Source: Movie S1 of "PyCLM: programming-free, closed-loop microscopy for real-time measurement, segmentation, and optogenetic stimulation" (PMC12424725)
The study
The authors build software that combines imaging, cell segmentation and patterned light delivery, and use it to study how light-controlled receptor tyrosine kinase activity affects cells in human MCF10A epithelial monolayers.

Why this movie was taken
It is the constant, local stimulation experiment done before patterns that change over time. The cells express OptoEGFR, an EGF receptor activated by clustering under 450 nm blue light, and are kept in starvation medium without serum, EGF or insulin. Left: nuclei stained with an infrared-fluorescent Hoechst dye (grey). Right: the same image with the illuminated region overlaid in teal; the overlay is not a fluorescence signal. The region is a circle of 125 µm radius; it looks oval because the frame is squeezed horizontally. Light is pulsed once per minute and images are taken every 5 min with a 20X objective. The clock shows hh:mm after stimulation, 00:00 to 13:20. Scale bar 100 µm (horizontal).

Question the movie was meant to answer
How, if at all, do the position, movement and density of cells inside and outside the illuminated region change over time?

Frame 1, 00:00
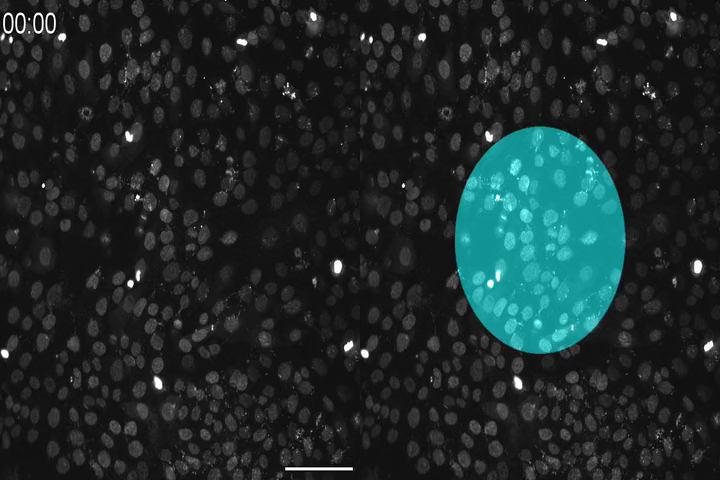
This is a sheet of MCF10A cells, a non-transformed human mammary epithelium whose cells are held together by cadherin junctions and grip the substrate through focal adhesions, so a pull by one cell is passed to its neighbours. Growth and motility in these cells normally depend on EGF, whose receptor drives Ras/ERK and PI3K signalling and, through them, actin protrusion, contractility and cell-cycle entry. Starvation removes that input, and OptoEGFR restores it without ligand: blue light clusters the receptors so that their kinase domains can activate one another. Pulsing light on one disc therefore sets signalling cells against starved neighbours in the same tissue, asking whether that boundary makes cells gather, disperse or stay put.

At time zero the nuclei show no sign of the disc. Most are smooth, oval interphase nuclei, spread unevenly: crowded below the disc, sparser within it, with nearly nucleus-free patches near its centre and to one side. Because only DNA is labelled, those patches could be bare substrate or widely spread cells. Small, intensely stained bodies scattered inside and outside are probably condensed nuclei of dying cells, plausible under starvation. This patchy starting density is the baseline against which later movement must be judged.

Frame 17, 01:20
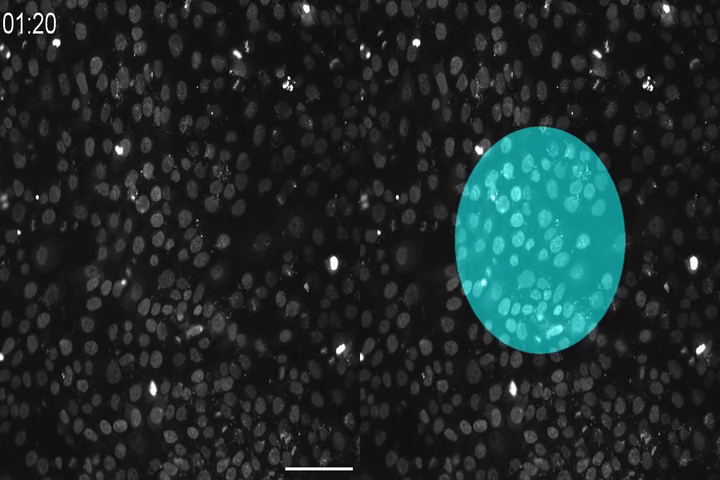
The whole sheet is sliding, and cells near the disc are already closing in on it. Nuclei across the field, including central ones, drift toward the left at about 8 µm per hour, which could be tissue flow or movement of the stage. Beyond that shared drift, nuclei just above the disc descend at about 11 µm per hour and the bright body there comes about 14 µm closer, while cells at the left lag behind the drift and those below climb only slightly. The average approach all round is about 5 µm per hour. EGFR-driven protrusion or contraction could act this fast, pulling neighbours through their junctions. Without a recording from before the light, flow that was already under way remains possible, and the number of nuclei inside has hardly changed.

The monolayer is also still dividing. Beyond the disc's upper-left edge, a cell whose chromosomes formed a ring at time zero, viewed down the spindle axis, separates them by 00:25. Inside, another condenses its chromatin by 00:25, aligns a plate by 00:40 and splits by 00:55. These cells must have committed to division before the light came on, since growth signals take many hours to drive a G1 cell to mitosis. Starvation therefore has not arrested everyone, and nuclear number alone will not report recruitment.

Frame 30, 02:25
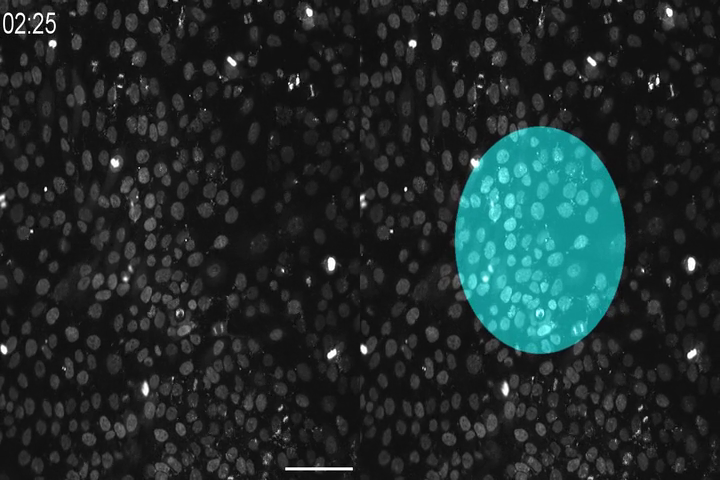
Cells on several sides of the disc are now moving toward it, which makes local recruitment likelier than one-way tissue flow. Nuclei just above descend at about 9 µm per hour, those to the left come in at about 5 to 8 and those below climb at about 5, while those on the right do little more than follow the slow leftward slide of the whole field. The bright bodies agree: the one above comes about 11 µm closer and a small one to the left about 9. Opposing directions are hard to get from a single pre-existing stream. Probably, activated cells contract and pull on starved neighbours through their junctions, though neighbours could also crawl inward. The body below slides sideways without approaching although the nuclei around it climb, so single bodies are imperfect reporters of the sheet. Nuclei inside have risen by only about a sixth, mostly in the lower left.

Division continues on both sides of the boundary. A cell at the upper edge and another near the disc's centre go from condensed chromatin to separated chromosomes by 01:50, while others divide outside the light. Mitosis thus adds nuclei inside without proving light-driven proliferation.

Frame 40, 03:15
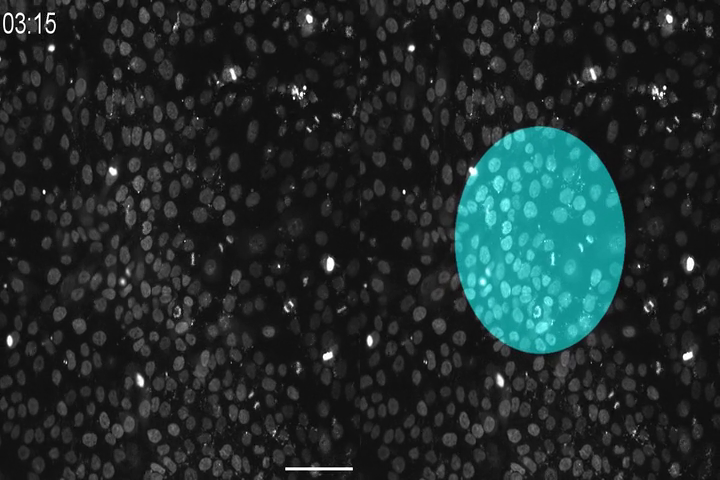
The cells around the disc keep converging, and bodies below now join the nuclei that were already climbing. The bright body beneath the disc, which earlier slid sideways, rises about 9 µm. One above descends about 13 µm, and another well to the lower left, some 150 µm beyond the edge, moves inward by about 12 µm. Nuclei just outside the edge average about 7 µm per hour inward. Motion several cell widths past the light fits pulling relayed through junctions, although a diffusible signal or neighbours crawling on their own could also do it. The right flank is the exception: its nuclei move in scarcely faster than the whole field slides, and the large body there barely moves.

Crowding inside is still modest, about a fifth more nuclei than at the start, gained on the left while the right stays sparse. Division contributes. One cell right of centre condenses its chromosomes by 02:40, aligns them by 02:50 and separates them by 03:05, while a nearby cell reaches metaphase. Others divide outside, so mitosis remains unspecific to the light. Lower in the disc, a cell has held its chromosomes in a ring or clump since about 02:20 without aligning them. Dim, crescent-shaped nuclear material cups this rounded cell, so a neighbour may have wrapped around it.

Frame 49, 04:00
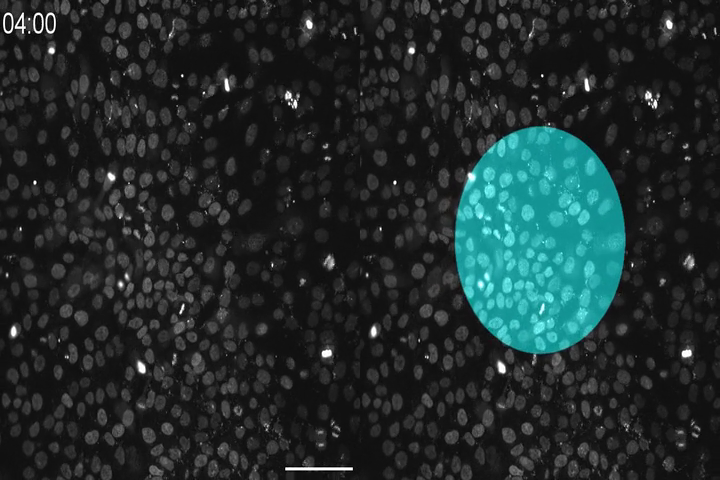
The sheet keeps converging at a steady pace, so pulsed OptoEGFR activation seems to sustain the inward drive rather than trigger one brief twitch. The body beneath the disc rises another 14 µm or so, and those above, to the upper right and far to the lower left each approach by about 10 to 14 µm, near 13 to 19 µm per hour. Ordinary nuclei just outside the edge average about 7 µm per hour, so these bodies mark some of the faster parts of the sheet. The right flank still gains little beyond the field's leftward slide, perhaps because cells beside the sparse right half pass on less tension. One small speck to the left moves outward, so it may be loose debris.

Crowding is building in the disc's left and lower parts, where small nuclei now pack closely: the disc holds about a third more nuclei than at the start, and its upper right has gained none. Mitosis contributes. The metaphase cell near the centre separates its chromosomes by 03:25 and one to its left by 03:40; the long-delayed ring cell below forms a plate only by 03:50, still unsplit at 04:00. Cells outside also divide. Beside the large bright body to the right, a dim nucleus condenses and, as the body fades from 03:55, two parallel bands of chromatin show at 04:00. A cell there is probably dividing and lifting the dead body out of focus, so this is not the body breaking up.

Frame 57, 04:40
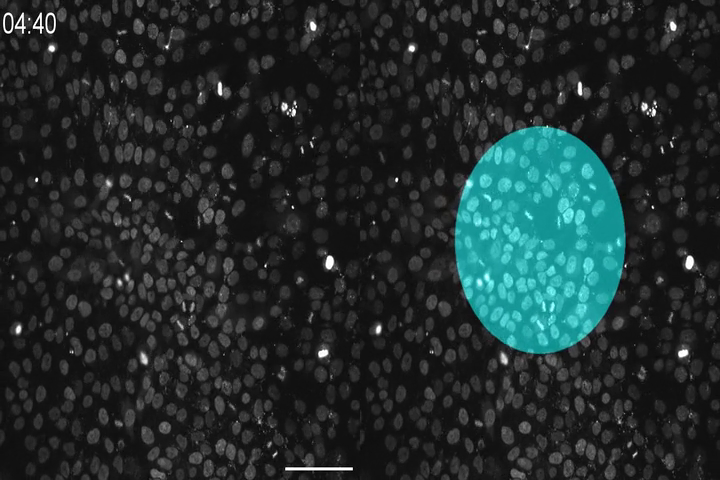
The sheet is still converging on the disc, with bodies above, to the upper right and below each coming about 8 to 11 µm closer, near 12 to 16 µm per hour, and nuclei around the edge averaging about 8. The right flank now begins to contribute: nuclei beside that edge move in at about 8 µm per hour, clearly faster than the field's residual leftward slide, though the large body there has not yet followed. The left flank, in contrast, has almost stopped approaching. The inward pull has therefore lasted hours under pulsed receptor activation, but its sources are shifting.

The new feature is a cluster of divisions inside. The delayed plate near the disc's lower edge splits by 04:20, about two hours after its chromosomes first condensed, against roughly half an hour for others here. Several nuclei in the upper half condense by 04:20 and align as plates by 04:35, and one by the right edge reaches anaphase by 04:40. Cells outside also divide, including the one beside the large right-hand body, whose chromosomes part by 04:10 before the body sharpens again, intact. The lit area now holds a large share of visible mitoses for its size, which weakens my view that mitosis is unspecific to the light. OptoEGFR signalling through ERK may be hastening G2 cells into mitosis, since 4.5 hours is too short to drive cells there from G1, though chance clustering is possible.

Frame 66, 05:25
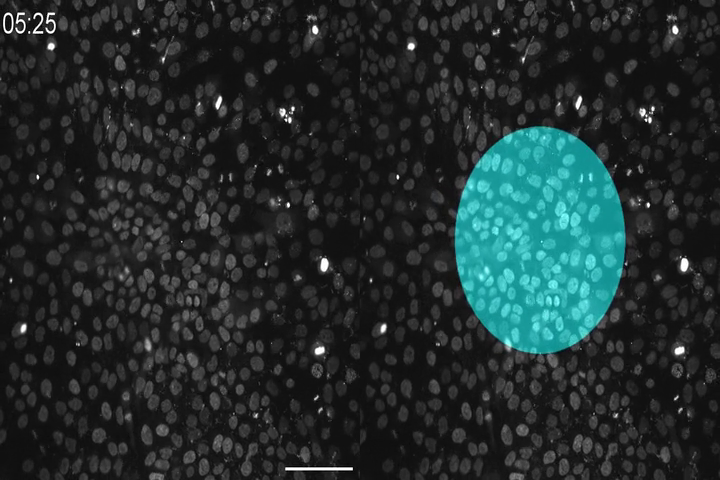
The sheet is flowing into the disc at its fastest so far, about 10 µm per hour averaged around the edge, and living cells are crossing it: a row of intact nuclei at the upper left moves roughly 8 to 10 µm inward, so the bright bodies do seem to ride with the sheet. The body above descends about 15 µm and the one below rises about 15 µm to reach the lit boundary. The large body on the right finally gains about 7 µm, and nuclei there come in at about 10 µm per hour, probably because tension has spread across the disc's sparse right half. The disc now holds about half as many nuclei again as at the start, with a gap still right of centre.

Mitosis looks less special to the light than at 04:40. One cell inside the upper right and another about 30 µm outside condense by 04:50, align plates by about 05:00 and separate chromosomes by 05:20, almost in step. Unless a signal spreads to neighbours, the cluster may have been chance.

The two daughters of the delayed division stay small, bright and side by side in a dark-rimmed space, with a dim nucleus bent around them. In entosis, where one living epithelial cell enters another, the outer nucleus is crescent-shaped and the inner cell lies in a large vacuole (PMC10907354). That is a plausible reading here, but no membrane is labelled.

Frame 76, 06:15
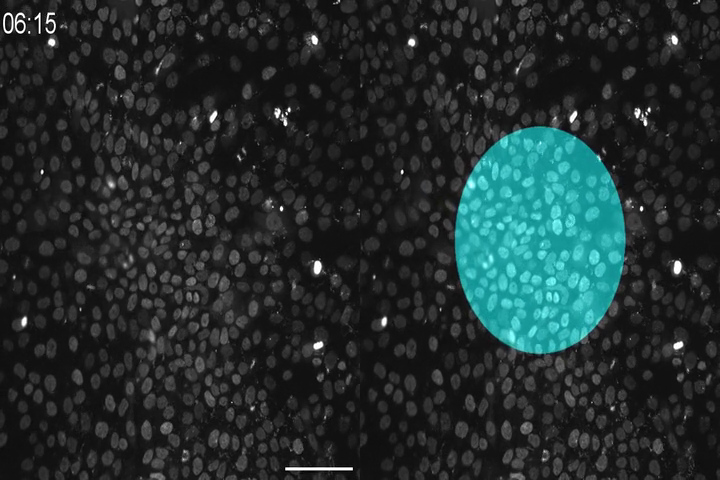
The sheet is still being drawn into the disc after six hours of pulsed activation, from above, below and the right. Nuclei just above come down at about 14 µm per hour, and those below and on the right come in at about 8 to 9, so the right flank now takes full part, supporting the idea that tension has spread across the sparse right half. The body above is fastest, gaining about 17 µm, the one beneath crosses about 11 µm into the light, and the large right-hand one gains about 10 µm; the lower-left and lower-right ones gain only about 4 to 5 µm. Range does not depend on distance alone: a body far to the upper right approaches by about 10 µm, but one far to the upper left drifts slightly away, so relay through the sheet is probably patchy.

In the crowded left half, several nuclei or bodies look blurred, as if lifted above the focal plane, and one brightens. Crowding may be making cells stack or extrude, though dead debris could look the same.

Division still ignores the boundary: a cell just outside the upper-right edge condenses by 05:50 and splits by 06:15, and others divide beyond the lower right.

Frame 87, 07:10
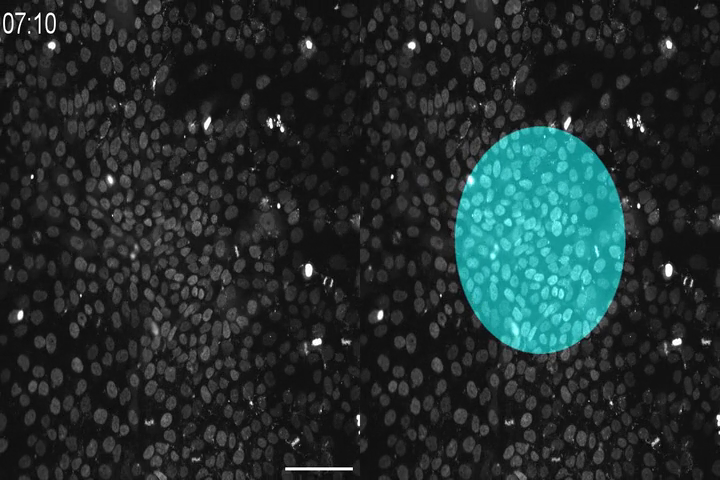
The sheet still converges on the disc from below, from the right and from above, while the left flank outside the light has stalled. Nuclei below the disc climb at about 10 µm per hour, now the fastest inflow. On the right, the large body comes about 12 µm closer, its fastest approach yet, and those above and to the upper right come about 10 µm closer. On the left, the lower-left body slides past and ends a few micrometres farther away, and a small body moves outward about 12 µm, though it could be loose. The left half of the disc is not jammed, however: its nuclei move toward the centre and upward at about 6 to 7 µm per hour. Probably the densely packed left and lower cells are streaming into the sparse right half, which still yields, while cells beyond the left edge do not follow.

The bright body at the upper-left edge sharpens but stays in place, so extrusion of a dying cell remains only possible.

Division continues on both sides. Right of centre, one cell forms a plate by 06:35 and splits by 06:45; another reaches metaphase by 07:10. A starved cell beyond the right edge has also separated its chromosomes, and others below form plates, so mitosis still does not mark the light.

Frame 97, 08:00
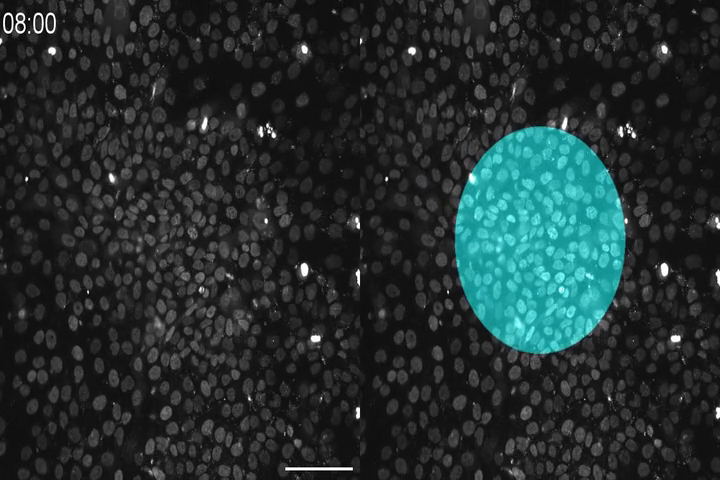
The sheet is now filling the disc's sparse right side, fed from several directions. Cells below still climb at about 9 µm per hour, the strongest inflow, while those above and on the right come in at about 6. A pair of intact nuclei outside the right edge moves about 13 µm inward, the fragmented body to the upper right about 15 µm and the large right-hand body about 6 µm, and the dark gap inside that edge narrows. Living nuclei move with the bodies, so this is tissue motion. Nuclei within the left half also shift about 7 µm per hour toward the right, so the disc is evening out its own density. The body above, long the fastest, has almost stopped at the lit boundary, probably because cells there now push against packed neighbours.

The lower-left body dims and blurs, which could be lifting or only a change of focus. Inside, one of the two sister nuclei in the dark-rimmed space, about three and a half hours after their delayed division, shrinks to a bright, round body, suggesting early death. A crescent-shaped nucleus still curves around the pair, so this may be death inside another cell rather than death from crowding.

Right of centre, the 07:10 plate splits by about 07:35; another cell condenses by 07:45 and aligns by 08:00. Starved cells to the lower right divide too, so mitosis still does not explain the convergence.

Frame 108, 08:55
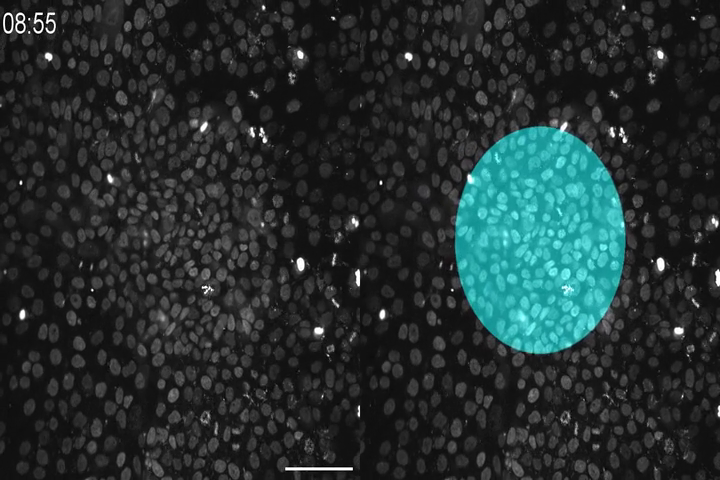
The sheet is still feeding the disc, now mainly from below, where nuclei climb at about 10 µm per hour; those on the right and above come in at about 5 to 6. The fragmented body at the upper right comes about 11 µm closer and the one farther out about 8 µm, while the large right-hand body gains about 7 µm. The lower-right body slides past, and a small body to the left drifts outward. Packing inside is now nearly even, with about 40 nuclei in each quarter and roughly twice the starting total. Cells from the left half have kept moving toward the right, so redistribution within the disc, as well as inflow, has closed the gap.

The lower-left body brightens and sharpens again in the same place, which fits a brief focal change. Inside, the shrunken sister nucleus breaks into several dense pieces by 08:30, and by 08:55 its sister can no longer be made out as an intact nucleus. The crescent-shaped nucleus beside them remains. Both daughters may therefore have died within a host cell, although ordinary apoptosis followed by engulfment would look much the same.

Two cells near the centre align plates by 08:10 and split by 08:30, and one just outside the left edge splits by 08:55. By then starved cells below and to the right hold most of the visible mitoses, so light on a cell is not required for division, though signals from lit neighbours remain possible.

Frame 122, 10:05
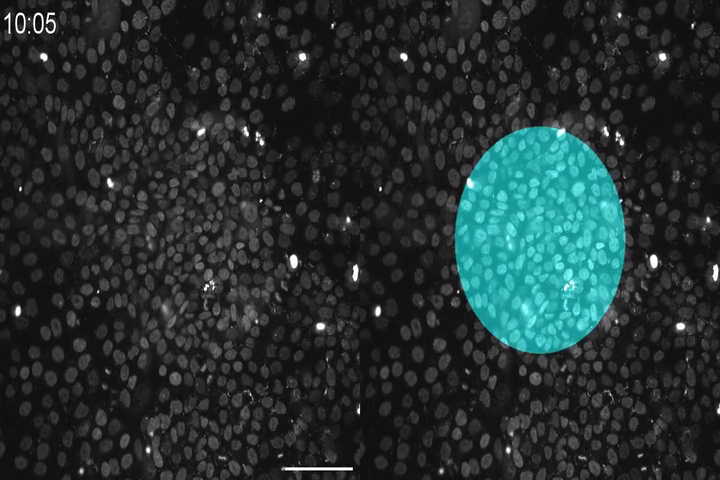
The disc still draws cells in from below at an almost unchanged 9 µm per hour, while the inflow from the other sides has slowed. Over 70 minutes the large right-hand body comes about 10 µm closer, but nuclei beside that edge average only about 4 µm per hour and those above about 5. The fragmented body at the upper right gains about 6 µm and the one above about 5 µm, while those at the upper and lower left drift outward by 5 or 6 µm. Bodies at the far upper right and lower right shift slightly the other way, so uniform drift cannot explain this. Nuclei inside have reached about twice the starting number and are now rising only slowly. Probably the packed interior increasingly balances the pull, and the crowded region below still has cells to give.

The nuclear fragments inside stay together among packed cells beside a bent nucleus. If they lie in another cell's vacuole, slow digestion would keep them in place.

Starved cells still divide: one below splits by 09:20, one outside the upper-right edge by 09:40, and another, condensed at 09:30 outside the lower-right edge, by 09:55. Few mitoses are visible inside, which favours recruitment as a major source of the crowding.

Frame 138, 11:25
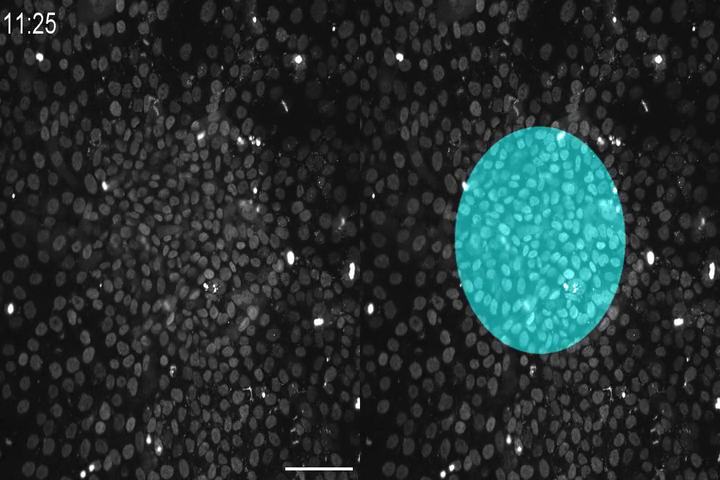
The inflow into the disc now survives mainly along one axis. Cells still come in from above and below, at about 6 µm per hour: over 80 minutes nuclei below rise about 8 µm, the fragmented body at the upper right moves in by roughly 8 µm and the one above by about 6 µm. Sideways, the sheet slides past rather than converging. Right-hand bodies still approach by about 5 µm, but those on the left retreat by 6 to 10 µm. Some of this could be whole-field drift, although bodies above and below barely shift sideways. More probably, the packed interior yields toward the left, where cells are sparser and unlit. The number of nuclei inside has stopped rising, while the band of starved cells just around the disc keeps filling.

Crowding therefore reaches past the light: nuclei now bunch in a hazy column just above the disc, perhaps overlapping as arrivals queue behind packed cells.

The nuclear fragments now lie in two groups, as two dead sister nuclei would leave, and are still not cleared. Starved cells still enter mitosis: one outside the upper-right edge shows a chromosome ring at 11:10 and a plate by 11:25.

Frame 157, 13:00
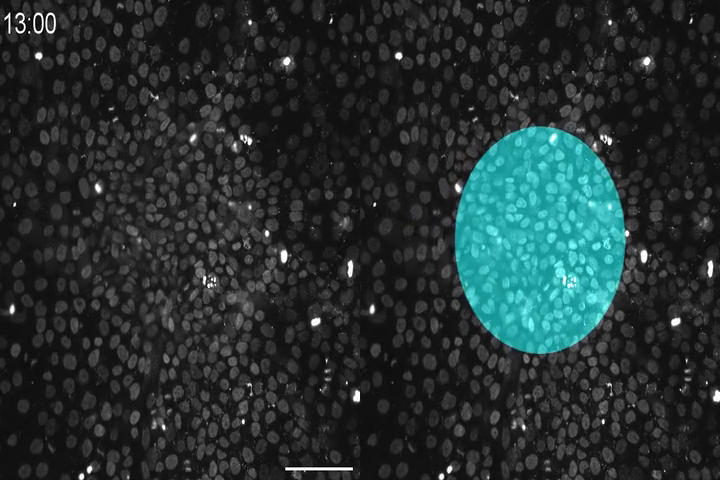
The disc remains the densest patch of the sheet after 13 hours, but convergence has almost ended and most of its cells are sliding sideways. Nuclei inside its left, right and upper parts move leftward at about 5 to 7 µm per hour. The far upper-right body moves about 17 µm the same way, the fragmented one and the large right-hand one about 10 µm, and even the body above shifts about 11 µm while descending only 2 to 3 µm. The one at the left edge retreats another 8 µm. Far-left bodies barely move, so whole-field drift cannot explain this. Probably the right flank is still pulled in while packed cells spill toward the left. Nuclei in the band around the disc have nearly doubled since the start, so crowding now extends well past the light.

The nuclear fragments are compact and bright, still held together after four and a half hours.

Starved cells keep dividing: the 11:25 plate splits by 11:40, a cell beyond the right edge by 12:10 and one outside the upper-left edge by 13:00. Lit cells divide too, with several plates in the disc's right half between 12:30 and 12:45. With mitosis common on both sides, proliferation alone is unlikely to account for a density peak centred on the light.

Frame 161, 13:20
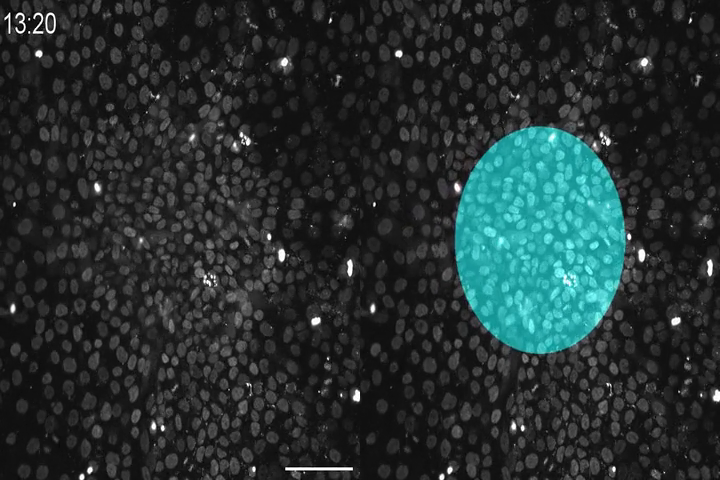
The sheet barely rearranges in these 20 minutes, and the crowded disc persists under continued OptoEGFR activation. The far upper-right body and the large right-hand one each move about 3 µm leftward, while the fragmented body, the one above and the far-left one stay within a micrometre or two. The right flank may still be creeping in against a packed interior, but so short a shift cannot show whether the sideways slide continues. The nuclear fragments remain together, still uncleared.

Division continues on both sides of the boundary. Inside the right part, a cell with condensed chromatin at 13:00 aligns a plate by about 13:10, still unsplit; below the disc, a starved cell condenses by 13:05 and forms a plate by 13:15.

Overall, the movie supports early recruitment from several directions, a peak of inflow between about five and six hours, then a slower, lopsided inflow, sustained longest from below, as crowding builds. Nuclei inside roughly double, and divisions on both sides add to the total. Nuclei alone cannot distinguish contraction by lit cells from neighbours crawling inward.

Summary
In this starved MCF10A sheet, light-clustered OptoEGFR restores receptor signalling inside one disc. Cells probably transmit the resulting forces to neighbours through cadherin junctions, although neither force nor signalling was imaged. At 00:00 the nuclei ignore the disc, with sparse patches inside. By 01:20 cells near it already close in at about 5 µm per hour on average, mostly from above, on top of a leftward slide of the whole field. By 03:15 motion reaches cells about 150 µm beyond its edge, and bodies above and below move at up to 15–20 µm per hour. Crowding builds first on the left and below. The sparser right flank joins between 04:40 and 05:25, when the average inflow peaks near 10 µm per hour. From 07:10 the left flank stalls, but cells inside the left half stream toward the sparse right, which is filled by about 08:55. Inflow from below stays near 9–10 µm per hour until about 10:05. Convergence has nearly ended by 13:00, when cells inside slide leftward. Mitoses on both sides add nuclei. One lit cell, apparently wrapped by a neighbour, takes about two hours to divide; a daughter nucleus shrinks by 08:00 and fragments by 08:30.

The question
The movie largely answers this. Nuclei detected inside rise from about 82 to 170, reaching a near-plateau around 10:05. Those in the surrounding 65 µm band rise from about 98 to 182, mostly later, and those farther out by only about a quarter, so no depleted ring forms. Outside cells move inward: from 00:00 to 13:20 the bright body above ends about 120 µm closer to the disc's centre, the large right-hand one and the one below about 80 µm each, and the lower-right one about 55 µm. Intact nuclei crossing the edge (05:25) and approaching with these bodies (08:00) show tissue movement. A rough estimate from nuclear speeds gives a net inflow of about 110 nuclei, enough to account for the whole gain of about 90, so recruitment is probably the main source; crowding makes both figures approximate. In the study's moving-bar movie, an area of similar size shows no sustained inflow, which supports a local effect of the disc. There is still no dark control or pre-light recording, and divisions were not counted. Contraction and crawling remain unresolved.

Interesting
1. Nuclei inside look smaller and more tightly packed than many outside by 10:05, with haze and apparent overlap around the disc's upper part by 11:25. Cells may be compressed laterally, made taller or stacked. I am confident of the packing, but not of layering. Confocal z-stacks with membrane and YAP labels would test it.

2. Starved cells divide outside the light as late as 13:00–13:20. They could retain growth signals from before starvation, receive ligands or mechanical cues from lit cells, or have escaped arrest. In other migrating epithelia, EGFR ligands relay ERK activation from cell to cell (PMC8548211). The divisions are clear; their cause is unknown. Compare unlit wells, block ligand shedding and image ERK and CDK2 reporters.

3. One lit cell may show entosis. Dim crescent-shaped nuclear material cups it from about 02:15, it stays in mitosis until 04:20, and its daughters sit in a dark-rimmed space until one, and probably both, die between 07:45 and 08:55. The fragments remain until 13:20. A crescent outer nucleus and a large vacuole are typical of entosis, and an inner cell can occasionally divide inside its host, though this is rare in MCF10A (PMC10907354). Mitotic rounding can also drive entosis in adherent epithelial cells (PMC5505699). The sequence is clear, but engulfment is a guess from nuclei alone. Follow many cells with membrane, lysosome and caspase markers.

